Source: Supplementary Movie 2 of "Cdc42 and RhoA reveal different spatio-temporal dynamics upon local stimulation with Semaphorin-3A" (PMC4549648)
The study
The authors image Rho GTPase activity by FRET in NG108-15 neuroblastoma cells while delivering the guidance molecule Sema3A locally, from lipid vesicles or coated beads positioned with optical tweezers.

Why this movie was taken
It shows one live transfected cell stimulated by breaking a single vesicle filled with 1 µM Sema3A with a UV pulse. By file number the sensor is for Cdc42 (mEGFP-Cdc42 plus mCherry-tagged Pak3 binding domain). No label names the sensor, and the companion movie of RhoA (Rhotekin binding domain) has the same format, so RhoA is not excluded. Single panel, ratiometric FRET image: warm colours mean higher GTPase activity, cold colours lower. The magenta cross marks the vesicle; the red line appears to be the initial cell edge, as in the paper's figures. Frames are 4 s apart; the printed clock runs from 0 to 908 s. Scale bar 20 µm.

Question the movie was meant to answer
Does GTPase activity change after local Sema3A release, where and when, and does the cell edge move?

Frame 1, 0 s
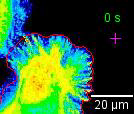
The system is the spread margin of an NG108-15 neuroblastoma cell, used here as a stand-in for a growth cone. Its edge is pushed by actin polymerisation and pulled back by myosin contraction and retrograde flow. Rho GTPases set that balance by cycling between GTP-bound and GDP-bound states under GEFs and GAPs: in other work, Cdc42 promotes filopodia and polarity, and RhoA contractility, although in fibroblasts Cdc42 also stays active while an edge retracts [PMC4766498]. Sema3A normally acts through neuropilin-1 and plexin-A receptors to collapse growth cones. Breaking the vesicle, about 14 µm from the nearest edge, should expose that flank first and test whether GTPase activity and protrusion change locally.

At the start the cell is well spread, with a broad, scalloped lamella facing the vesicle and its margin on the reference outline. Thin radial ribs cross the periphery, probably actin bundles or small folds. The FRET ratio, identified as Cdc42 activation by the movie's legend, is high in the central cell body, extends outward in short tongues, and falls in the lamella. That gradient may not be purely activity: in a two-molecule sensor, the donor-to-acceptor balance also varies between thick cytoplasm and thin edge, and dividing weak signals creates false gradients near the edge [PMC8418531]. Changes from this baseline will therefore tell more than absolute levels. A neighbouring cell, or another part of this one, touches the side away from the vesicle.

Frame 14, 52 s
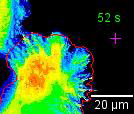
Within the first minute the cell becomes lopsided: Cdc42 ratio falls just behind the vesicle-facing flank and rises in the cell body and at the margin opposite, while the edge between starts to move. The loss is strongest at the root of the vesicle-facing lobe and cleft; it begins gently, steepens after about 24 s and is clear by 40 s. The opposite margin rises over the same time. This front-to-back pattern is what local suppression near Sema3A with activation on the far side would look like, but cytoplasm shifting away from a thinning flank would look similar.

The vesicle-facing lobe pulls back by roughly 1–2 µm, leaving thin strands that are probably retraction fibres or filopodia, and the cleft beside it opens as its margin recedes. The adjacent lobe crosses the reference outline by about 1 µm, with its ratio rising behind the advancing edge. That pairing fits less Cdc42-driven actin assembly where the cell retracts and more where it protrudes. However, a small higher-ratio patch persists inside the retracting lobe, so the loss is uneven. The frames do not show the vesicle's rupture, and spontaneous edge fluctuation remains possible.

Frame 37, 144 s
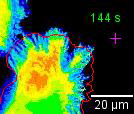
The cell is now reshaping its flank by remodelling separate lobes, rather than withdrawing uniformly from the vesicle. The adjacent lobe extends to about 3 µm past the reference outline. Its core ratio climbs from 68 s, peaks around 96–100 s as the edge advances, then fades by 144 s while the cell body behind it brightens. A transient Cdc42 pulse could support actin-driven protrusion, but the peak lies several micrometres behind the edge, so cytoplasm flowing into the lobe could also contribute. The rise at the margin opposite the vesicle fades by about 124 s and returns by 144 s, so that early polarity is not yet stable.

The vesicle-facing lobe narrows as the clefts on both sides deepen, yet its inner ratio rises and its tip regains or slightly crosses the outline. Its earlier retreat was therefore partly reversible, which weakens a simple collapse nearest the source. Farther along that flank the sheet recedes up to about 4 µm, while one thin spike, probably a filopodium, reaches about 4–5 µm past the outline. It drops out of view at 104–112 s, returns at 116–120 s, and is not seen from 124 s; at least the first disappearance was loss of detectable signal rather than of the spike. Local Sema3A signalling and spontaneous edge cycling both remain possible.

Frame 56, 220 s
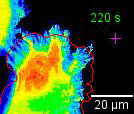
The cell is becoming more polarised, with its strongest Cdc42 signal in the body and adjacent lobe while the vesicle-facing flank declines. In the body, two high-ratio patches grow and merge into one domain that reaches the margin opposite the vesicle by about 208 s. Meanwhile the body behind the farther, receding flank loses ratio, and the vesicle-facing lobe's inner patch shrinks toward its base by 220 s, although the base itself regains some of the ratio lost in the first minute. Cdc42 activity could be redistributing away from the Sema3A source, although cytoplasm shifting or thickening could look similar.

The adjacent lobe sprouts thin spikes, probably filopodia, reaching about 5–6 µm past the outline by 168–184 s before stalling. Its core ratio climbs again from 156 s and stays high while its tip ratio falls, so the earlier "transient pulse" was only a dip, and a high core does not ensure further advance. Farther along the flank, strands shorten as the edge settles about 5 µm inside the outline, consistent with sustained local contraction.

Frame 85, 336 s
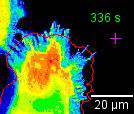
The vesicle-facing lobe now collapses: between 260 and 280 s its thin sheet withdraws from between stiff, straight strands, and by 336 s its remaining sheet lies about 2–4 µm inside the outline. The outermost strand does the opposite, lengthening by about 1.5 µm from 276 s until its tip passes the outline. An advancing tip suggests a filopodium with growing bundled actin; the other strands may be that or retraction fibres still attached to the substrate. In this cell line, growth cone collapse commonly begins with loss of the lamellipodium while bundles persist, even without an added cue [PMC3705140]. Losing the web but keeping the bundles therefore suggests failing sheet-like actin assembly or rising contraction, as expected of Sema3A, but is not specific to it.

The high-ratio domain leaves the side opposite the vesicle, becomes highest at the adjacent lobe's base from about 250 s, then extends into the body behind the vesicle-facing flank. This corrects my idea of steady redistribution away from the source. Farther along that flank, short spikes regain 1–2 µm, so contraction there was not sustained. Cdc42 activity may support that renewed protrusion, but cytoplasm drawn back from the collapsing lobe could also raise the ratio. The adjacent lobe's spikes gain about 1 µm, then stall.

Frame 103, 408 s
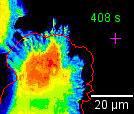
The vesicle-facing lobe finishes withdrawing its sheet and becomes blunt, about 4–5 µm inside the outline, while its last straight strands flicker at the limit of detection. They still reach the reference line at 384–392 s, with the outermost about 2 µm beyond it, and look broken at 396 s. They vanish at 400 s, return with the same position and length at 404 s, and are invisible again at 408 s. A strand could hardly be lost and rebuilt in place within 4 s, so the blinking is most likely signal dipping below threshold, and this frame alone does not prove that they detached.

The adjacent lobe shows the same split between sheet and bundle: its spikes lengthen by 1–2 µm, the longest to about 8 µm past the outline, while the web around that spike withdraws. Bundled actin may persist where sheet-like assembly fails.

The high-ratio domain consolidates at this lobe's base and fades behind the vesicle-facing flank, where the earlier regrowth reverses by about 1–2 µm. Cdc42 activity and protrusion fall together there; thinning cytoplasm remains an alternative. Part of the margin opposite the vesicle also recedes, or thins below detection, by about 2 µm, so edge loss is not confined to the exposed side.

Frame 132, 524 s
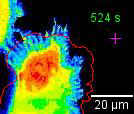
The collapsed lobe now loses its strands gradually, well after its sheet, rather than re-extending. The strands that were invisible at 408 s return at 412 and 420 s along their old paths, so they had not been shed. The outermost is last seen at 420 s. The strand nearer the cleft still reaches the outline at about 452 s, shortens by about 1–2 µm between 456 and 512 s, and is gone by 516 s. Slow shortening fits disassembly or retraction of a thin actin bundle, or a retraction fibre letting go, better than a snap. The lobe's inner ratio falls over the same period, and no sheet fills in.

The adjacent lobe's spikes hold their length, about 8 µm for the longest, as the web between some of them thins. Meanwhile its high-ratio tongue withdraws gradually by roughly 2–3 µm, and from about 490 s the peak shifts from the lobe base to a body patch that has brightened since 428 s. Established spikes evidently do not need a nearby Cdc42 maximum. Ratio also declines behind the farther flank, whose edge settles about 1 µm farther in. Redistributed GTPase activity or cytoplasm moving bodyward could explain the shift; a late, specific Sema3A response is unproven.

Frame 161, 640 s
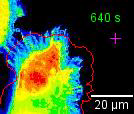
The adjacent lobe now loses its longest spike, so the stability I described earlier was temporary. The spike still reaches about 8 µm past the outline at 544 s, is missing at 548–552 s, is back at full length at 556 s, and does not return from 560 s to 640 s. The reappearance in place shows that it thinned to the limit of detection before its outer 3–4 µm was lost, so no single fast retraction is recorded. By 640 s the remaining spikes reach about 5 µm past the outline. The web between them stays continuous to roughly 2–3 µm past it but is slightly sparser beyond, so sheet-like protrusion is retained without growing.

The body patch condenses into a compact maximum, while the high-ratio tongue re-advances about 1.5–2 µm toward the lobe, mostly after 600 s. This Cdc42 change follows the spike loss and cannot explain it.

The vesicle-facing lobe probes outward by 1–2 µm around 540–548 s and repeatedly between 580 and 624 s, without lasting gain. Meanwhile the lamella toward the neighbouring cell loses ratio, leaving thin strands with darker gaps. Thinning this far from the vesicle suggests cell-wide remodelling or a spread response, not a purely local Sema3A effect.

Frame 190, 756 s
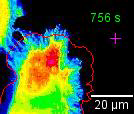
The cell shifts its Cdc42 maximum back toward the vesicle side while its outline barely moves, so signalling and edge motion are largely uncoupled here. A second peak appears at the adjacent lobe's base by 660–680 s and strengthens to 756 s, while the body patch about 10 µm away fades, mostly after 680 s. The two sites seesaw rather than one patch travelling between them. They may compete for limited activators or active GTPase, as in other polarising cells. Local thickness changes remain possible, although the steady outline gives no sign of a large cytoplasmic flow.

The cleft, the margin nearest the new peak, does not advance. The adjacent lobe stays about 3–5 µm past the reference outline, with short spikes growing along its neighbour-facing shoulder, and the vesicle-facing lobe stays collapsed despite a modest ratio rise at its base. The high-ratio domain also recedes about 4 µm from the side opposite the vesicle, and the low-ratio body region merges and expands. By contrast, the inner lamella toward the neighbour regains ratio strongly, so its earlier loss was reversible close to the cell body. Such late reversals argue against a stable Sema3A-imposed polarity.

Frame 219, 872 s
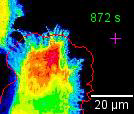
The cell now largely holds its Cdc42 pattern, which suggests a semi-stable state rather than continued back-and-forth switching. The maximum stays at the adjacent lobe's base throughout. It spreads slightly toward the lobe as its sharpest centre fades a little by 852–872 s, while the body patch completes its decline by about 784 s and then levels off above its starting value. The seesaw I described has therefore stopped, which weakens the case for competition between the two sites.

The lobe's neighbour-facing shoulder loses its web after about 816 s, exposing a thin strand by 852 s, with spikes still about 4–5 µm past the outline. High Cdc42 ratio several micrometres behind the edge does not preserve the sheet there. Meanwhile the lamella toward the neighbour keeps the ratio it had regained near the cell body and adds a little more toward the adjacent lobe; cytoplasm refilling it is as plausible as GTPase activation.

The vesicle-facing lobe extends thin spikes, probably filopodia, by only about 1–2 µm despite a modest rise at its base. It remains collapsed, so the local retraction outlasts the Cdc42 changes around it.

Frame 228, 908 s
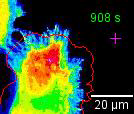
The cell ends the recording in nearly the same state, with no new retraction or sustained protrusion over these last 36 s. Its Cdc42 maximum remains at the adjacent lobe's base. The sharp centre intermittently strengthens again, so its earlier fading was probably fluctuation rather than the start of a decline. The lamella toward the neighbour loses a little ratio.

The vesicle-facing lobe remains about 4–6 µm inside the reference outline from its tip to its shoulder beside the cleft, while the adjacent lobe's spikes hold about 5 µm beyond it. Part of the margin opposite the vesicle also lies about 3 µm inside its starting position. The lasting outcome is therefore uneven rather than purely local: the largest loss of sheet is on the flank nearest the vesicle, with protrusion beside it and a smaller retreat far away. This fits Sema3A-induced collapse, probably by suppressing actin assembly or raising contraction. However, the shifting Cdc42 ratio does not track the edge closely, and without an unstimulated control, spontaneous remodelling remains possible.

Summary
The margin of this NG108-15 cell reflects competition between actin-driven protrusion and contraction or retrograde flow, which Rho GTPases help set. Local Sema3A is expected to tip that balance toward collapse through neuropilin/plexin receptors. By 52 s the flank nearest the vesicle was withdrawing while the adjacent lobe advanced. By 220 s part of that flank lay about 5 µm inside its starting outline, although the vesicle-facing lobe's tip had recovered. That lobe then lost its sheet, starting between 260 and 280 s, while its straight strands persisted: they blinked in and out of detection from 400 s, the outermost was last seen at 420 s, and the last was gone by 516 s. Later spikes never rebuilt a sheet. The adjacent lobe extended spikes to about 8 µm beyond the outline, then lost the longest by 560 s, ending about 5 µm beyond it.

The movie's legend identifies the FRET ratio as Cdc42 activation. In the first 52 s it fell at the root of the vesicle-facing flank and rose in the body and at the opposite margin. The body rise continued, with fluctuations, to 220 s. The maximum then sat at the adjacent lobe's base from about 250 s, in the body from about 490 to 660 s, and at the lobe's base again from about 670 s to the end.

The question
The movie answers this partly. The edge clearly moves: it stays near the outline at 0 s, has retracted in part by 220 s, and the sheet is lost across the vesicle-facing lobe from 408 to 908 s, while the adjacent lobe protrudes. Cdc42 ratio also changes. The legend describes activation in the region opposite the stimulus, and the frames show this by 52 s and again at 208–220 s, but it is not sustained: the later maximum lies at the adjacent lobe's base at 408, 756 and 908 s. Near the vesicle, the ratio at the flank's root falls early and mostly recovers, while the lobe itself rises and then falls as it collapses. The ratio therefore tracks edge motion poorly. The movie cannot attribute these changes to Sema3A: rupture is not visible, there is no pre-stimulus or empty-vesicle control, part of the opposite margin also recedes by about 3 µm, and thickness can affect the ratio. The companion RhoA movie is not a control, since that cell was also stimulated. Its margin retracts too, and its ratio rises behind the retracting edge, so a rise in the thick cytoplasm is not unique to the Cdc42 sensor.

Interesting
First, the vesicle-facing lobe lost its sheet before its straight strands (sheet from 260 s, last strand by 516 s). Branched actin may fail before bundles, or the strands may be passive retraction fibres; the outermost lengthened before it disappeared, which favours a filopodium. In NG108-15 growth cones, observed collapses start with lamellipodium loss, and filopodia can persist or become retraction fibres, without an added cue [PMC3705140]. The order is clear; the mechanism is uncertain. LifeAct imaging with Arp2/3 and fascin markers, plus inhibition of Arp2/3 or myosin, would separate these.

Second, the Cdc42 maximum settled several micrometres behind the adjacent lobe's edge, and the edge barely responded as it strengthened (680–908 s). Active Cdc42 there may serve membrane traffic or polarity, or work with contraction: in fibroblasts it stays active during retraction as well as protrusion [PMC4766498]. My confidence is moderate for the pattern and low for its function. A binding-dead sensor, a volume marker and optogenetic activation at that site would test it.

Third, the neighbouring region's ratio also rose modestly between 0 and 220 s, while a gap at the contact widened, mainly after 640 s, to about 5 µm by 908 s. Spreading signal, a UV effect or sensor bleaching could raise the ratio; contraction could open the gap. I am fairly sure of both changes, not their cause. UV-only and empty-vesicle controls, with bleaching correction, would help.

